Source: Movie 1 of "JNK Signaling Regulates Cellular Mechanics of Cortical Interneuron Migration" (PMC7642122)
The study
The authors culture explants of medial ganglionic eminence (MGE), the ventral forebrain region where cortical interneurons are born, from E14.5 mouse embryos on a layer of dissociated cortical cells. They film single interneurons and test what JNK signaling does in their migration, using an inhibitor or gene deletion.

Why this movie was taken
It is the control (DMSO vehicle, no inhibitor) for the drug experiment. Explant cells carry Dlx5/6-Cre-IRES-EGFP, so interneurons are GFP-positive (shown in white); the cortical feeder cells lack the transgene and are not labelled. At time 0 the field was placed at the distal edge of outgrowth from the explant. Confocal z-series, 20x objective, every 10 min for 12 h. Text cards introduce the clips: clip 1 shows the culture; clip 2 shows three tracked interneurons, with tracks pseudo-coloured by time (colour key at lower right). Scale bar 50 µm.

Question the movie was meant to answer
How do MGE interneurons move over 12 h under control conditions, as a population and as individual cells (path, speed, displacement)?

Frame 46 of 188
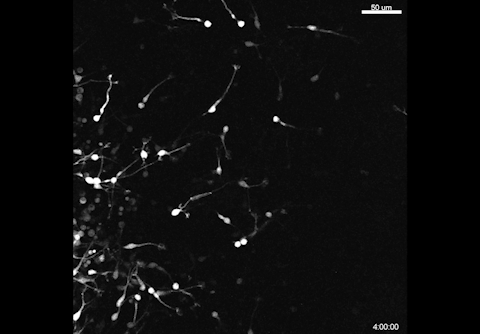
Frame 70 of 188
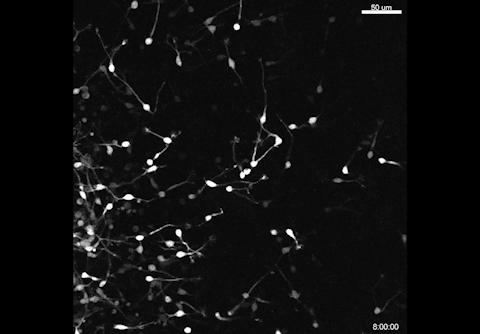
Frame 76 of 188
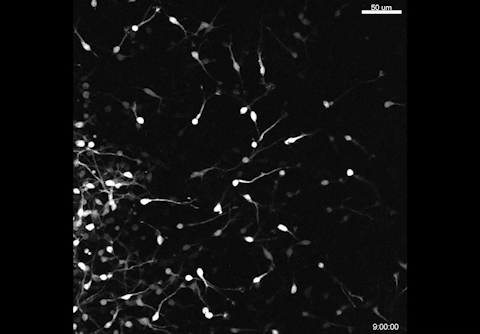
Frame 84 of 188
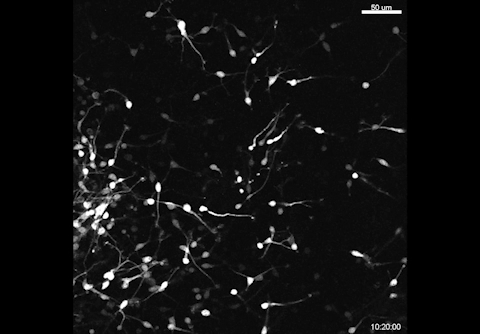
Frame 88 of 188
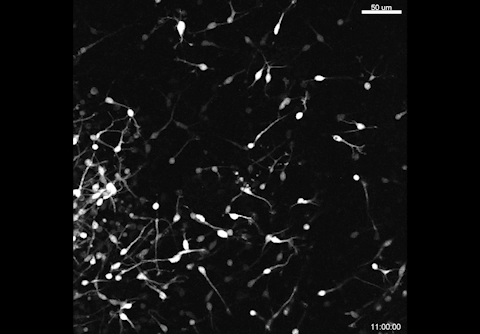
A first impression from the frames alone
Two tracked interneurons meet closely, and the tracks then exchange headings. Seen: at 2:40 two bright somata lie almost touching where the two tracks converge. Before this, Cell 1 runs nearly straight outward and Cell 2 climbs obliquely. Afterwards Cell 1 parks, forks and leaves obliquely, while Cell 2 bends onto an outward heading, so each takes roughly the other's former direction. The notes treat Cell 1's pause as its own steering and do not mention the encounter. Inference: contact between the cells could trigger the pause and branch reselection (contact repulsion between interneurons is known from other work). Alternatively the tracker may have exchanged the two identities between 10-min frames. On the contact sheets either soma at 2:40 could plausibly supply either soma at 3:00. An exchange would change the path, speed and straightness given for two of the three example cells.

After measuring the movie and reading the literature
Two neurons cross paths, then part without swapping
In one crossing seen in one movie, two migrating neurons pass almost touching and leave on roughly exchanged headings; their branches indicate that the tracker did not mix them up, and the fork and bend they later followed were there before the cell bodies met.

Whether the two cells' processes physically touch cannot be tested here: there is no depth and frames are 10 minutes apart. What follows rests on one encounter in one movie.

Two labelled interneurons do meet where the reader says. Their cell bodies close from 70 to 9 µm, are nearest at 2:50, then separate. Cell 1 sits still for about an hour; Cell 2 makes its largest step. Cell 1's heading changes from 11° to 48°, Cell 2's from 52° to about -8°. The exchange of directions is real but approximate.

A swap by the tracker is unlikely. Before the meeting Cell 1 has two branches and Cell 2 a single process that bends outward. Afterwards the cell that stays still carries both branches, while Cell 2's process disappears as its body moves along it: three of three markers agree. In the frame of closest approach the branch roots overlap, so this is strong but not final.

Contact between cell bodies fails on order. Cell 1's fork is visible at 2:30 and Cell 2's bend at 2:40, when the bodies are 27 and 16 µm apart. Each cell then follows a process it already had. The paper reports 1.83 splits per hour and 31-minute pauses in controls. Across 826 samples, closeness did not detectably change turning (p = 0.34), and stalling was rarer near neighbours.

Some measurements point the other way. Two of six stalls in the author tracks, including this one, began with a neighbour at 15 µm. The closest bin, 26 samples, had the largest turns and most stalls. The Cell 3 pair advances side by side for 50 minutes but then parts. In Movie 2, under JNK inhibition, one crossing cell carries on while the other stays parked and forked. Of two splitting clips, one shows no labelled neighbour at the tip and the other has cells nearby.

Contact between processes remains open. The fork arises as Cell 1's growth cone crosses Cell 2's process; a third cell overlaps Cell 2's process as it bends, then crosses Cell 1's lower branch just before that branch is lost. This is one cluster in a projection, and my proximity test would not see it.

The best reading is the known one: interneurons grow several branches and keep one. The same tracks are plotted in Fig. 1B without comment. Contact repulsion by glial precursors is published, and short contacts between explant interneurons are noted. I found no paper showing that such contacts set branch choice, and this movie cannot show it.

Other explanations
1. Tracker swapped Cells 1 and 2 (about 7%). For: 10 min sampling, touching somata at frame 39, a 33 µm jump, a small linking-cost margin. Against: 3 of 3 process markers keep the published identities. The z-stack is not available.

2. Soma contact repulsion (about 5%). For: timing of the pause; 2 of 6 stalls start near a soma. Against: fork and bend come first; only 1 of 2 cells paused; no population effect on turning. Cell 3 and a partner sit side by side at frames 45-50 (about 50 min) while advancing, though they then part in different directions, which a delayed repulsion would also give.

3. Contact between leading processes triggers forking, turning or branch loss (about 15%). For: the fork arises at the crossing (35-37); a third cell overlaps Cell 2's process at 38-39 as it bends, then its process crosses Cell 1's lower branch at 41-43, which is lost by 44. Against: one cluster, in projection; unlabelled feeder cells are invisible; splitting is frequent anyway. My soma-distance test does not measure this, so it is not excluded.

4. Display or drift artefact (<2%). The two clips match frame for frame, with no repeats or jumps.

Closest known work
Nearest opened: PMC7642122 (source): same cells and the mechanism of branching, pausing and choosing a branch; it does not analyse encounters. What is left as new is only the description of one crossing in this movie.

PMC10538647 (review, opened): interneurons branch, retract unselected branches and move the nucleus toward the stabilised one, as Cell 1 does. It also describes contact repulsion of interneurons by oligodendrocyte precursors (Lepiemme 2022, not opened).

PMC9339236 (commentary, opened): in that repulsion the interneuron retracts its leading process, changes polarity and leaves. Differs: the partner is a glial precursor.

PMC9642031 (opened): interneurons leaving MGE explants make many short-term contacts with nearby migrating cells. Similar assay; the passages read do not tie contact to turning or branch choice.

PMC8152951 (abstract opening only): clustered protocadherins and interneuron spacing, not live encounters.

Contact repulsion between Cajal-Retzius cells is recalled from memory; the search did not return that paper, so it is untested here.

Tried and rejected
Identity swap: judged unlikely from branch continuity.

Population proximity test: 413 automated tracks, 180 of at least 8 frames; it reproduced 20/23, 41/45 and 50/53 author links and registers Cell 1's stall when run on the author track. Limits: only effects above roughly 10° or 8 percentage points were detectable from the null spread; no synthetic effect was injected; links fail most where somata merge; only 26 samples lie within 12 µm; process contact was not measured. The turn difference (+6.6°) lies on the contact side but within the null; stalling was rarer near neighbours (one-sided p for more stalling 0.99).

Pause versus neighbour distance in the three author tracks: medians were larger when paused (39.8, 63.3, 43.1 µm) than moving (31.3, 35.5, 28.2 µm); faint somata were missed and significance was not tested. Yet 2 of 6 stalls started with a neighbour at 15 µm.

Saturation: somata are saturated in the display, so their brightness was not used for identity.

Not run: process-contact statistics against shuffled data; z separation (no stacks).

Side note: identity looks less secure for Cell 3 and its partner at frames 45-50, two touching saturated somata; not tested further.

